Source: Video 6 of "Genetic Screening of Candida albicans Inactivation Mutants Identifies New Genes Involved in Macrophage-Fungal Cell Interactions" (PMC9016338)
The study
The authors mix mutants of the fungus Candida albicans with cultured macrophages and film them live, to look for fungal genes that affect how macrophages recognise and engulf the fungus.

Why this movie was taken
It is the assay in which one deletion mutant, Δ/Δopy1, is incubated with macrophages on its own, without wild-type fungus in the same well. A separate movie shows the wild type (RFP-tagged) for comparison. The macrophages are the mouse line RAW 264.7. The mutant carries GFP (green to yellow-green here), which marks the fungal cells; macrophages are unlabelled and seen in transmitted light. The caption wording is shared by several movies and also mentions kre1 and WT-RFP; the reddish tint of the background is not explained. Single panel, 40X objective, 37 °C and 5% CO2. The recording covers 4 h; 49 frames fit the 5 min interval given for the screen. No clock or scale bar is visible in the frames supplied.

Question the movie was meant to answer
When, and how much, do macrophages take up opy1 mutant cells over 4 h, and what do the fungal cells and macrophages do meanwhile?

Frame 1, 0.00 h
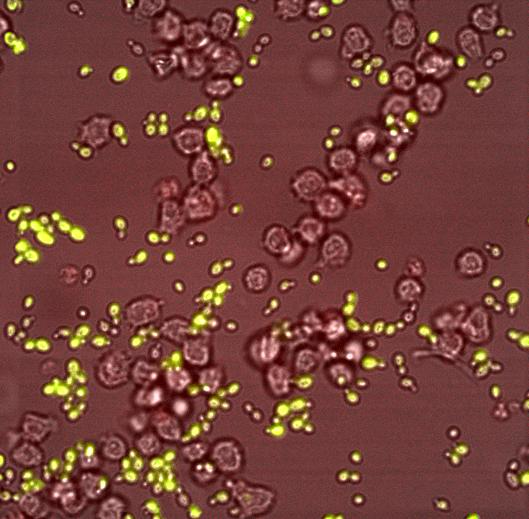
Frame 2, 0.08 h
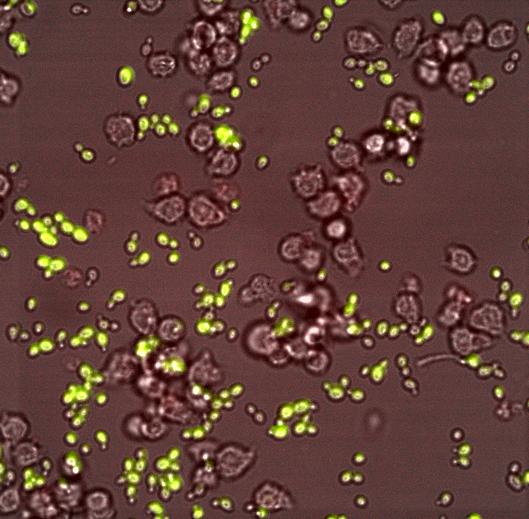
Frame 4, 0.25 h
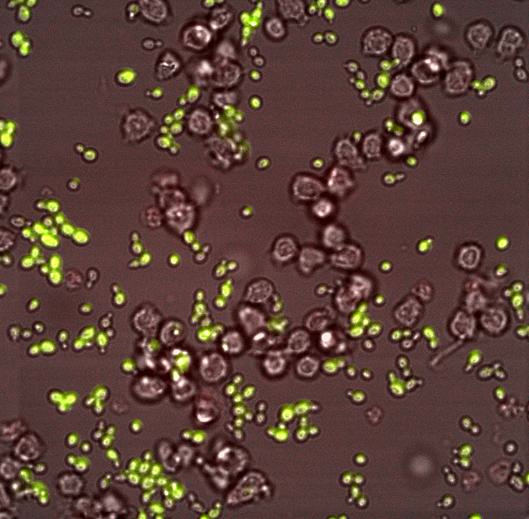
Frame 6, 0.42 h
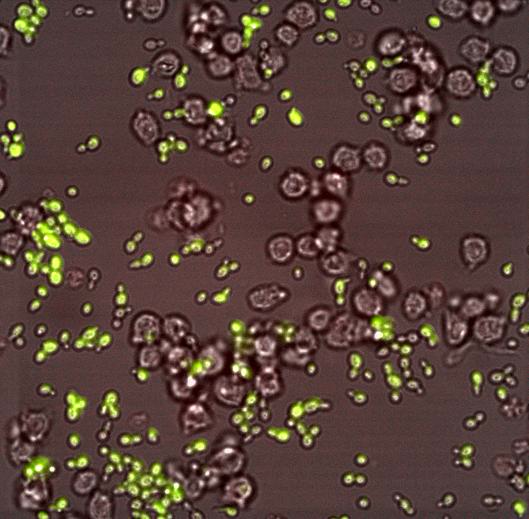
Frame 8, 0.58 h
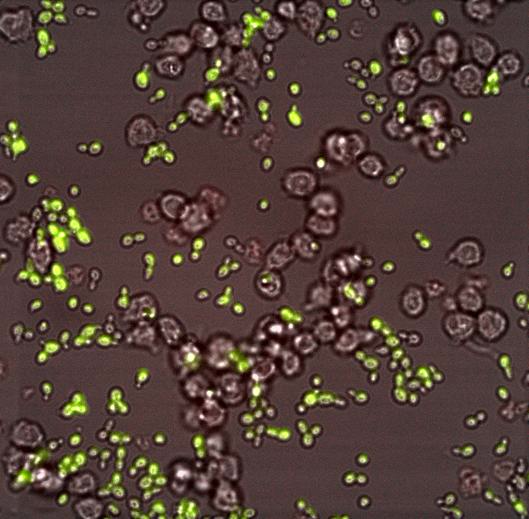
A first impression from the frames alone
One yeast seems to survive three separate macrophage encounters uneaten and stays unbudded for about 3 h before germinating. Seen: a single round, bright, apparently unbudded yeast can be followed, with position gaps, from the first frame. The hunter bunches yeasts beside it at 1.67-1.75 h. The tip of a rosette macrophage touches it at 2.17 h. The hunter carries it from about 2.50 to 3.00 h. It is then free, and a tube lengthens from 3.08 to 4.00 h. The notes describe only the last contact. Inference: refusal by two or more macrophages points to a property of the yeast (less exposed ligand, different wall, quiescent state) rather than one full macrophage. The delay could be an arrested cell-cycle state or inhibition by contact. Identity across 1.75-1.92 h is probable, not certain.

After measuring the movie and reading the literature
A late-sprouting yeast survives repeated macrophage contacts
One round fungal cell can be followed through all four hours, is touched three times by two macrophages and carried by one of them without being visibly swallowed, and sprouts only at about three hours; a few other late sprouters, including one never seen touched and one wild-type cell, suggest that the late sprouting is ordinary variation, while the reason it was not swallowed is untested.

What could not be tested comes first: whether unbudded yeasts are refused more often per contact than budded ones. Too many tracks beside macrophages were lost, and no surface stain exists. Any property of this yeast is therefore inference.

The first reader's yeast is real and is one cell. It starts round, unbudded and GFP-bright in the left centre and can be followed at every 5-min step; the doubtful gap at 1.75-1.92 h closes with no competing free cell nearby. The one step that depends on judgement is 2.58-2.75 h, when the macrophage carrying it turns.

It has three contacts with two macrophages, and none of the three ends in visible uptake. A macrophage loaded with green fungus slides against it at 1.67-1.75 h and leaves, while a neighbouring budded and germ-tube group stays with the macrophage. The tip of another macrophage touches it in one frame, 2.17 h. The first macrophage then holds it at its edge from 2.42 to 3.00 h and lets go. A partial cup is not excluded in two frames. The yeast is smooth to 2.42 h, partly hidden to 3.00 h, and already bears a small projection when released. The delay is thus 2.4 to 3.0 h.

Late germination is not special. Of ten usable cells seeded at the start, two, this one and a cell with no macrophage contact seen, are unbudded at about 2.4 h. A further cell stays unbudded to about 3.2 h, lies against macrophages twice without uptake, and then germinates. One wild-type cell stays round to about 2.6 h away from macrophages. Neither contact nor the mutation is needed for the delay. Small cells are known to germinate late (PMC9130707), but this cell is not measurably small.

The non-uptake is less trivial. A hold of about 35 min is long against a 6.7 min mean for wild type in another macrophage line (PMC3305454), and this goes against chance alone. Yet the source paper already reports slow uptake of opy1 yeast before germ tubes and poor uptake of yeast-locked cells, and plots the first from this assay. A busy macrophage is a possible partner cause, although it seems to have taken in the neighbouring group. Two of two late cells touched while unbudded were not engulfed, but there is no comparison rate, and the wild-type cell was engulfed only after a tip had formed.

Verdict: the observation stands with corrections. A fungal property is possible but untested; inhibition of germination by contact is disfavoured. It is a clear single-cell example of a population effect already published.

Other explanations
1. Hunter full or slow (macrophage side): about 40% as a contributor to contacts 1 and 3, overlapping the main explanation. For: by eye the most heavily loaded macrophage nearby; it loses the yeast twice. Against: the attached budded/germ-tube group appears to be taken in between frames 22 and 30, so it was not simply satiated at contact 1. It says nothing about contact 2.
2. A surface or resting state of late unbudded opy1 yeast causes both non-uptake and delay: about 15%. For: 2 of 2 late cells with contact while unbudded (target, B) were not engulfed. Against: n=2 with no matched rate; one already larger cell, (437,17), also lies against a macrophage from about 0.9 to 1.6 h and still shows a bud outside at 1.25-1.6 h (ambiguous track), so non-uptake in contact may not be special to unbudded cells.
3. Contact delays germination: about 5%. Cell C and the isolated wild-type cell (1 each) are against.
4. Partial engulfment then expulsion: about 10%. Frames 31 and 33 overlap the outline; no z or membrane marker.
5. Wrong identity in frames 32-34: about 5%.

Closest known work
Nearest: PMC3305454 (opened, passages; Lewis 2012). Engulfment timed after contact: wild type mean 6.7 min, 95% within 15 min; slower for yeast-locked and glycosylation mutants. Same: contact and engulfment are separate steps, set by surface and morphology. Differs: other mutants and macrophage line; passages read do not describe release of an uneaten yeast. Left as new: one yeast's full history of three contacts, a 35-min hold, release and late tube.
PMC9016338 (source, opened): same movie; population curve only.
PMC9130707 (opened, passages; Zhao 2022): small wild-type cells germinate later, citing Chaffin and Sogin 1976. Differs: 40-min assay without macrophages; my target is not measurably small.
PMC3430864 (opened in full; Bain 2012): non-lytic expulsion and partial engulfment; differs, as those cells were internalised or hyphal.
PMC9589029 (opened, word search without a match): nothing usable.
PMC12970326 (not opened; title and opening only): a lead for the resting-state reading.

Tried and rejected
Tests that failed or went against a reading. Automatic GFP tracking, frames 31-49: failed on the bright macrophage, replaced by eye. Small size as cause of lateness: ring diameter 14.5 px is inside the 11-15 px of nine others, so not supported; GFP-area rank is weak. The a check entry named 'second' was the wrong cell, (384,265), which germinates at about 1.1 h, and is not used for cell B. Cohort of 14: tracks (253,81), (235,204), (457,434), (71,437) lost or swapped; (142,99) already has a small bud at the start; (496,272) has a tube by about 0.5 h and is then lost at a macrophage, uptake likely but unproved; (437,17) ambiguous. So no germination-time distribution and no refusal rate is claimed. The 35-min hold goes against pure chance; the uptake of the neighbouring group goes against a simply full hunter. GFP fading of the target (64 to 16) runs with field dimming and tube growth, not interpreted. The dark cell near (185,370) was not followed reliably.

